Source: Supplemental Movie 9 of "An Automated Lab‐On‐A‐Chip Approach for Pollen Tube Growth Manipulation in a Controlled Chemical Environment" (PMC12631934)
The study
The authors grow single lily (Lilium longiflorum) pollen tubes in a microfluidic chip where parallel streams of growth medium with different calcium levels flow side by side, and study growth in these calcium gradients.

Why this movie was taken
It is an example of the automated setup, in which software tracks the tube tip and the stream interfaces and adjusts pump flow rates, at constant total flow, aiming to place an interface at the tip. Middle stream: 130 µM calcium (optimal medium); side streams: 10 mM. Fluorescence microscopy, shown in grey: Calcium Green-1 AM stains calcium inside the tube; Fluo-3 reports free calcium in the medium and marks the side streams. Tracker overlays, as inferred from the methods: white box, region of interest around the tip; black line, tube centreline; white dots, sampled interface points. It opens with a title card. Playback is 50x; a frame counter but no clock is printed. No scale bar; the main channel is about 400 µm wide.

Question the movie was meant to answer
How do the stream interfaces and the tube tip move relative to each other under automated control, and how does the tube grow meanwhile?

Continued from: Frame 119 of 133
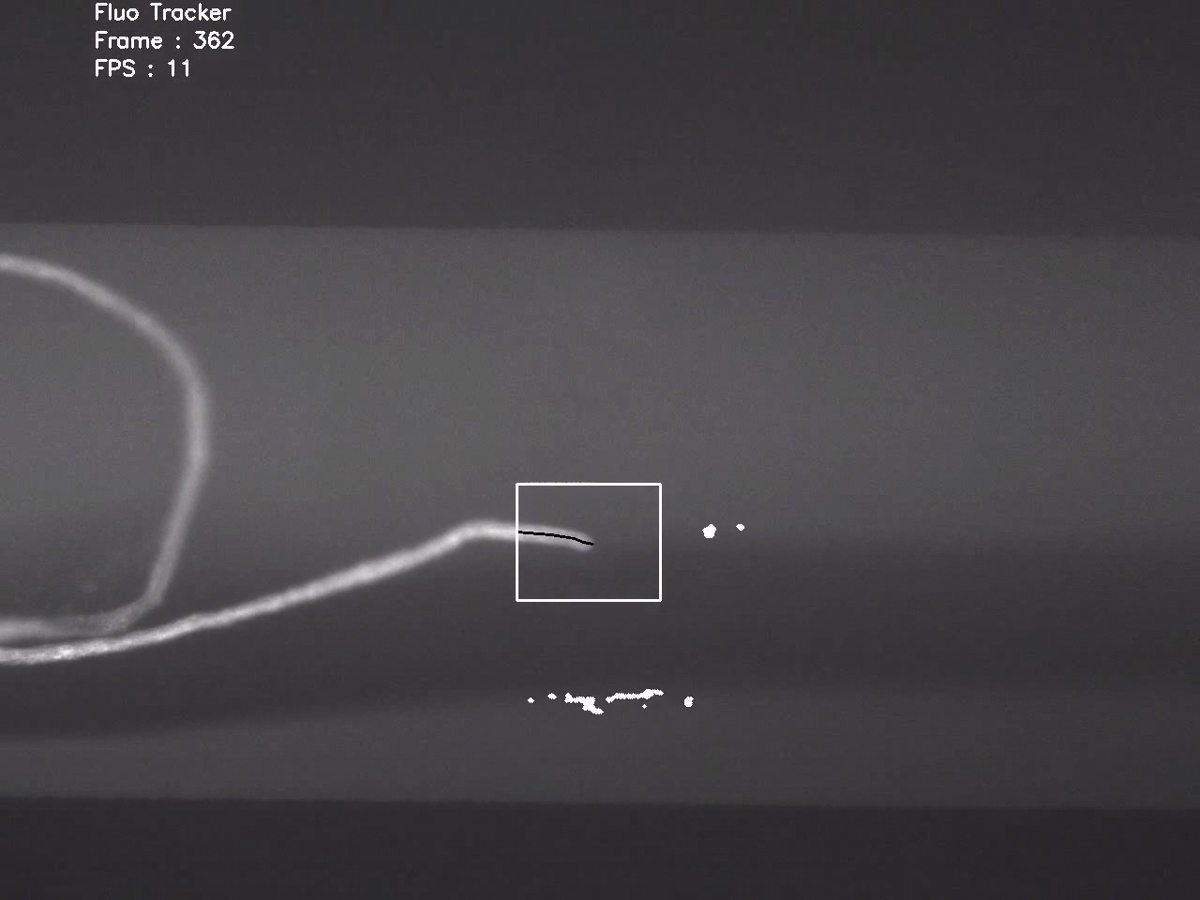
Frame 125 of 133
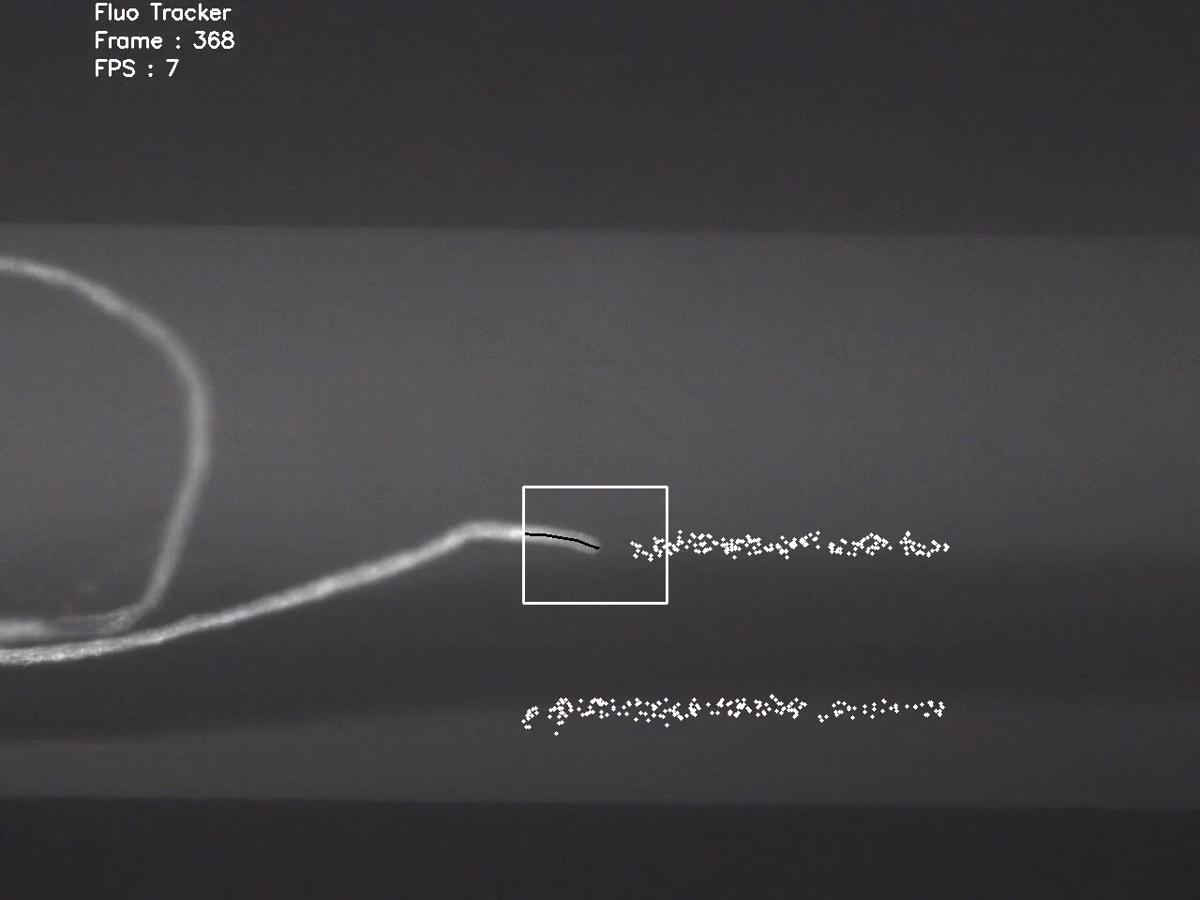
The tube keeps elongating at about the same pace while the calcium step returns to its tip. The dome gains roughly 4–5 µm on the approximate scale, with the older shank and looping stretch at rest. It moves 2–3 µm sideways as it does so, steeper than before, which strengthens the case for a slight turn toward lower calcium, though the tilt near the tip now levels off at about 17°. The bend began before the step came back, so this return did not trigger it; uneven secretion, wandering or drag remain possible causes.

The nearer interface shifts about 13 µm toward the middle stream in the first half, then eases back slightly and holds level with the apex. The farther one moves several microns the same way, so the 130 µM stream mostly shifts sideways. Samples within about 25 µm of the tip make straddling of the step likely. Calcium Green-1 does not rise with the returning step; near the tip it dims further, to about two-thirds of the shank's brightness, perhaps partly because the dome is slightly blurred here.

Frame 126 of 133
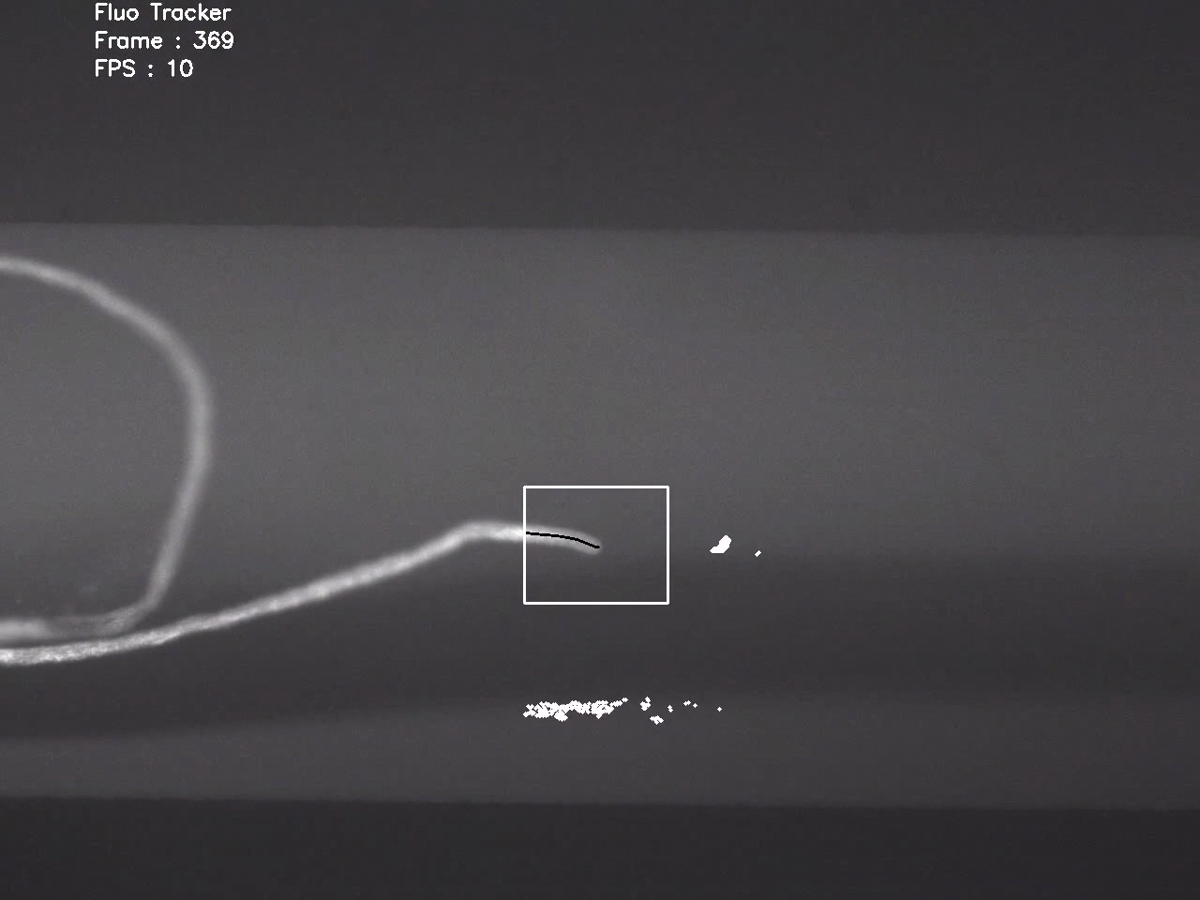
The tube does not visibly change over this single step. At its earlier pace the dome should add less than 1 µm, which the tracking cannot resolve. The bend toward lower calcium persists without sharpening, the older shank and looping stretch stay still, and Calcium Green-1 shows no new tip rise.

The calcium step also appears to hold level with the apex, so the dome probably still straddles it. Only a small cluster of samples remains on the nearer interface, about 85 µm ahead on the approximate scale, but it lies at the same height across the channel as before, and the Fluo-3 edge shows no clear shift. The farther interface holds too, although its samples now bunch near the tip's level along the channel. Losing so many points while both boundaries stay put supports detection noise rather than a change in flow, but leaves the tip's exposure more extrapolated.

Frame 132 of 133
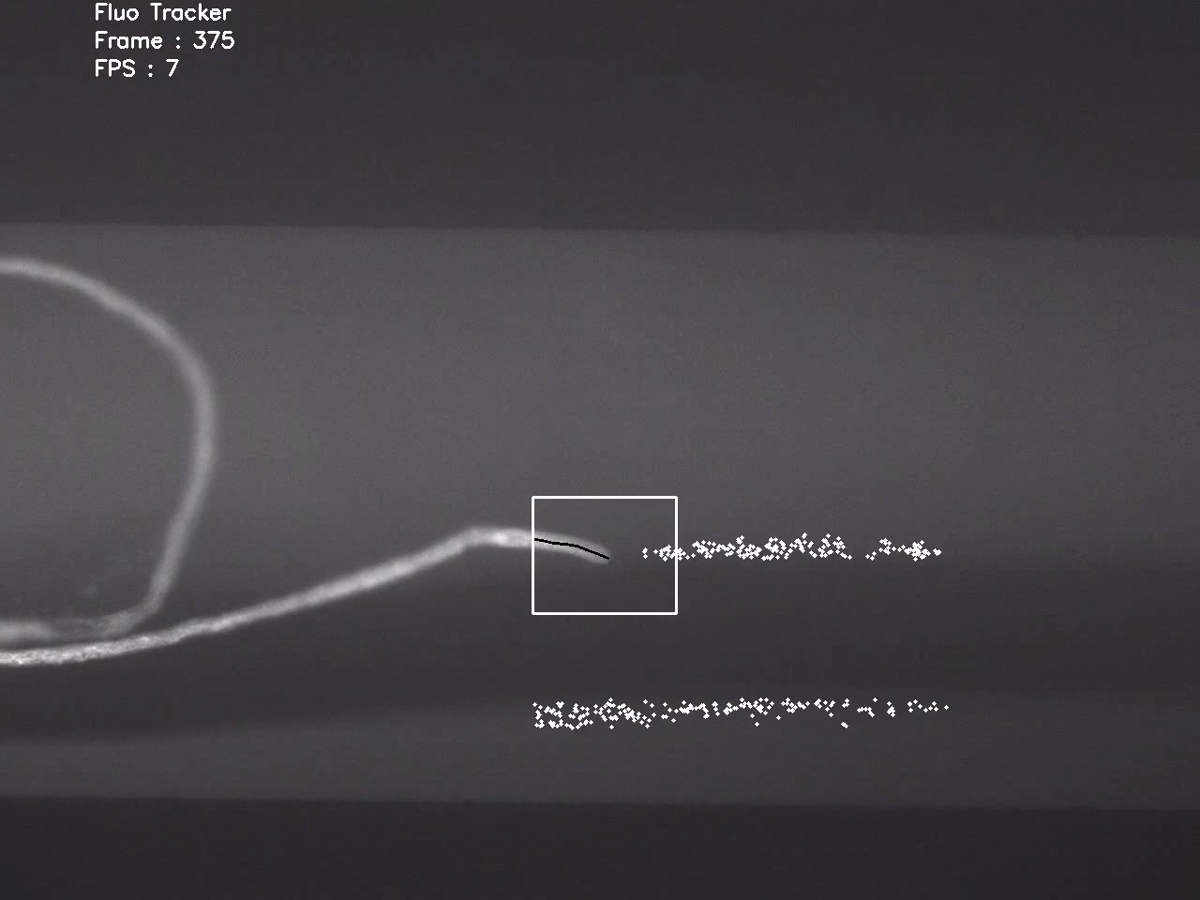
The tube probably keeps elongating slowly at its apex while flow gradually carries the whole visible cell toward the middle stream. The tip gains roughly 6 µm along the channel on the approximate scale, but a couple of microns may be passive. The shank and looping stretch creep sideways through much of the interval, by about 2–4 µm in all, with a sharper step of about 2 µm in the shank near the end, while the channel walls stay put.

The tip's late sideways step of about 4 µm is therefore mostly displacement, not turning. Its tilt toward lower calcium stays at about 17°, so this adds no evidence for chemotropism.

The nearer interface moves 3–5 µm in the same direction, as expected if high-calcium flow pushed both. The farther one holds, so the 130 µM stream narrows slightly. With samples about 25 µm ahead, the dome probably still straddles the step, perhaps slightly to its low-calcium side. Calcium Green-1 stays dimmer at the tip than in the shank and shows no rise: growth survives the repeated changes, consistent with internal calcium control but not proof of it.

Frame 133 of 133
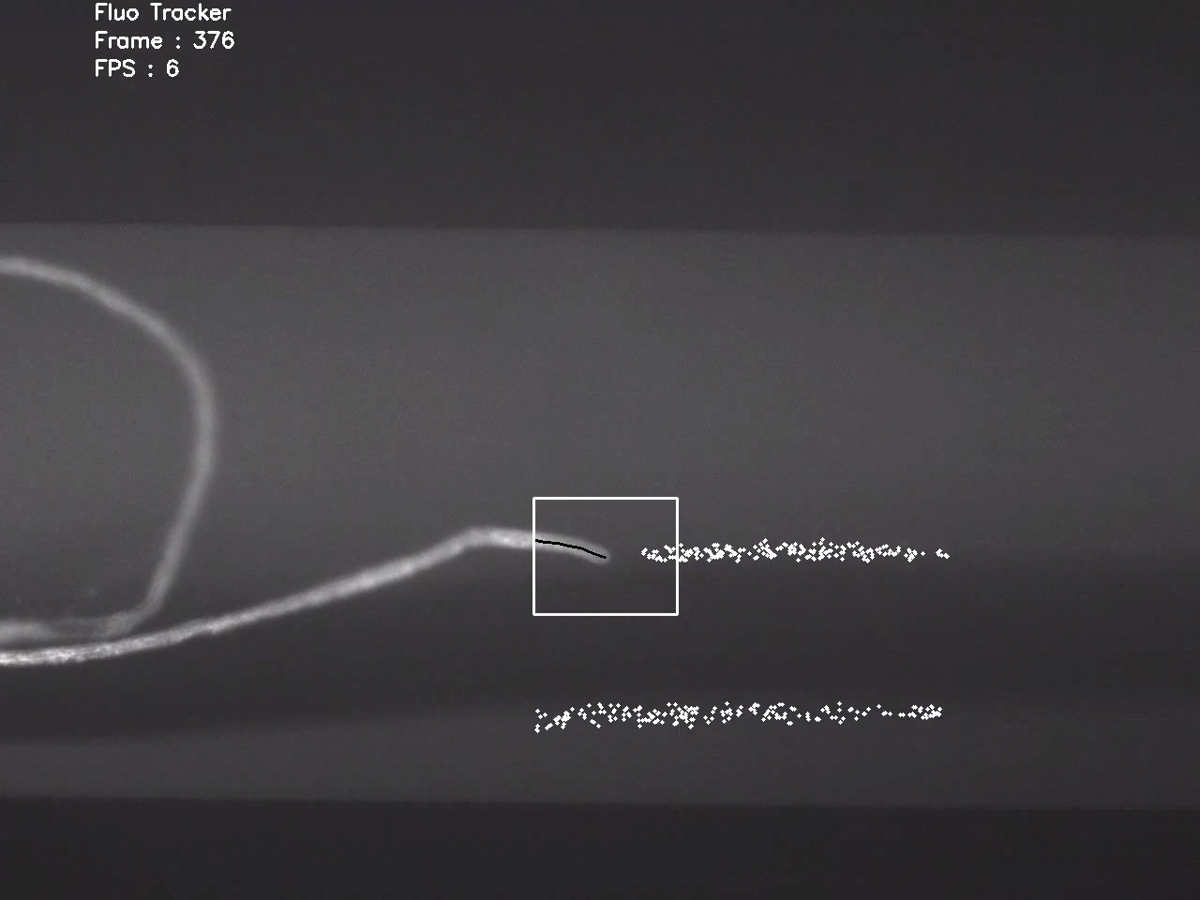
The tube does not visibly grow over this last single step. Less than 1 µm of new wall would be expected, too little for the tracking to resolve. The shank and looping stretch shift by up to about 1 µm more in the direction of the recent drift, so that displacement has slowed but may not have stopped, and it has not sprung back. The bend toward lower calcium persists, and Calcium Green-1 shows no new tip rise.

Both interfaces stay within their scatter, and samples within about 25 µm of the apex still make straddling of the step likely.

Over the whole movie, the calcium step crosses the tip's line of growth repeatedly, mainly because the streams move, while the dome advances at a near-steady pace. The cell therefore tolerates brief, diffusion-blurred changes, probably through internal calcium control and the slow averaging of wall assembly. It changes course twice, both times toward lower calcium: by about 30° when the jolt came just after the first contact with the step, and by about 10° late on. Uneven secretion, wandering or drag could each explain a turn; one tube, without a uniform-medium control here, cannot show chemotropism.

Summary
The lily pollen tube lengthens only at its apex, where turgor stretches soft wall and secreted vesicles renew it. From other work, external calcium crosslinks and strengthens pectin; whether tip calcium drives secretion is disputed, because in lily its rise follows growth [PMC5371762]. No clock is shown, so times are frame numbers.

By frame 21 the tip neared the 130 µM/10 mM boundary. At frames 28–29 the whole visible tube swung sideways by about a diameter near its tip, with the Fluo-3 edge shifting the same way, so flow probably moved it. Growth then continued: from frame 39 to 133 the tip gained about 80 µm along the channel, a near-steady 0.8–0.95 µm per frame on the approximate scale. The nearer interface repeatedly shifted toward and away from the middle stream, with the largest swing in frames 89–103. Smaller passive shifts of the cell came near frames 47–49 and 126–133. The tube changed course twice: by about 30° at the jolt, from slanting into high calcium to about 5° toward low calcium, and by another 10° in frames 109–121. Calcium Green-1 near the tip rose by 20–30% between frames 44 and 72, reaching about the shank's level, then fell to about two-thirds of it by frame 125.

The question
Partly answered. The relative movement is clear: growth carries the tip steadily along the channel, while flow moves the interface faster across it and back. The step lay near the tip at frames 39–44, to its low-calcium side at 55 and 72, to its high-calcium side at 103–119, and near it again at 125–133. Control was therefore approximate, with an apparent overshoot around frame 103. Between frames 39 and 133 tip and interface both drifted roughly 25–30 µm toward the middle stream. About 10 µm of the tip's share was passive, and the controller chases the tip, so this does not show the cell following calcium. Growth continued throughout. Exposure at the dome is extrapolated, and no uniform-medium control is shown.

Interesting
1. The tube keeps a fixed bend where its tip was at the frame 28 jolt, and its direction changes by about 45° overall, away from high calcium. The jolt and first contact with the step nearly coincide, so this movie cannot separate mechanical from calcium-dependent turning. Companion movies favour calcium: with 20 mM side streams and the interface on the opposite flank (Movie 11), a tube turns about 65° toward the middle stream while its shank hardly moves, and one also turns away from 7.5 mM (Movie 8). The bend is confident, calcium as its cause moderately so. Test: repeat jolts in uniform medium, and swap which flank faces high calcium.

2. Growth rate barely changes during interface swings. Wall assembly may average brief changes, or diffusion and pectin buffering may blunt them. Moderately sure, since jitter hides short pauses and oscillations; lily tubes in standard medium pulse about every 6 µm of growth [PMC6092427]. Test: image faster while applying steps of different duration, tracking growth and pectin esterification.

3. Calcium Green-1 near the tip rises while the dome probably sits at or inside the step, eases as the step withdraws, but does not recover during the frame 98 swing or the return after 119. The rise is seen without a change in apparent tube width; its cause is uncertain. Calcium entry is possible, and dye dilution, bleaching, thickness or late defocus could explain the fall. No steep tip-high gradient is resolved. Test: use a ratiometric calcium sensor with confocal imaging.

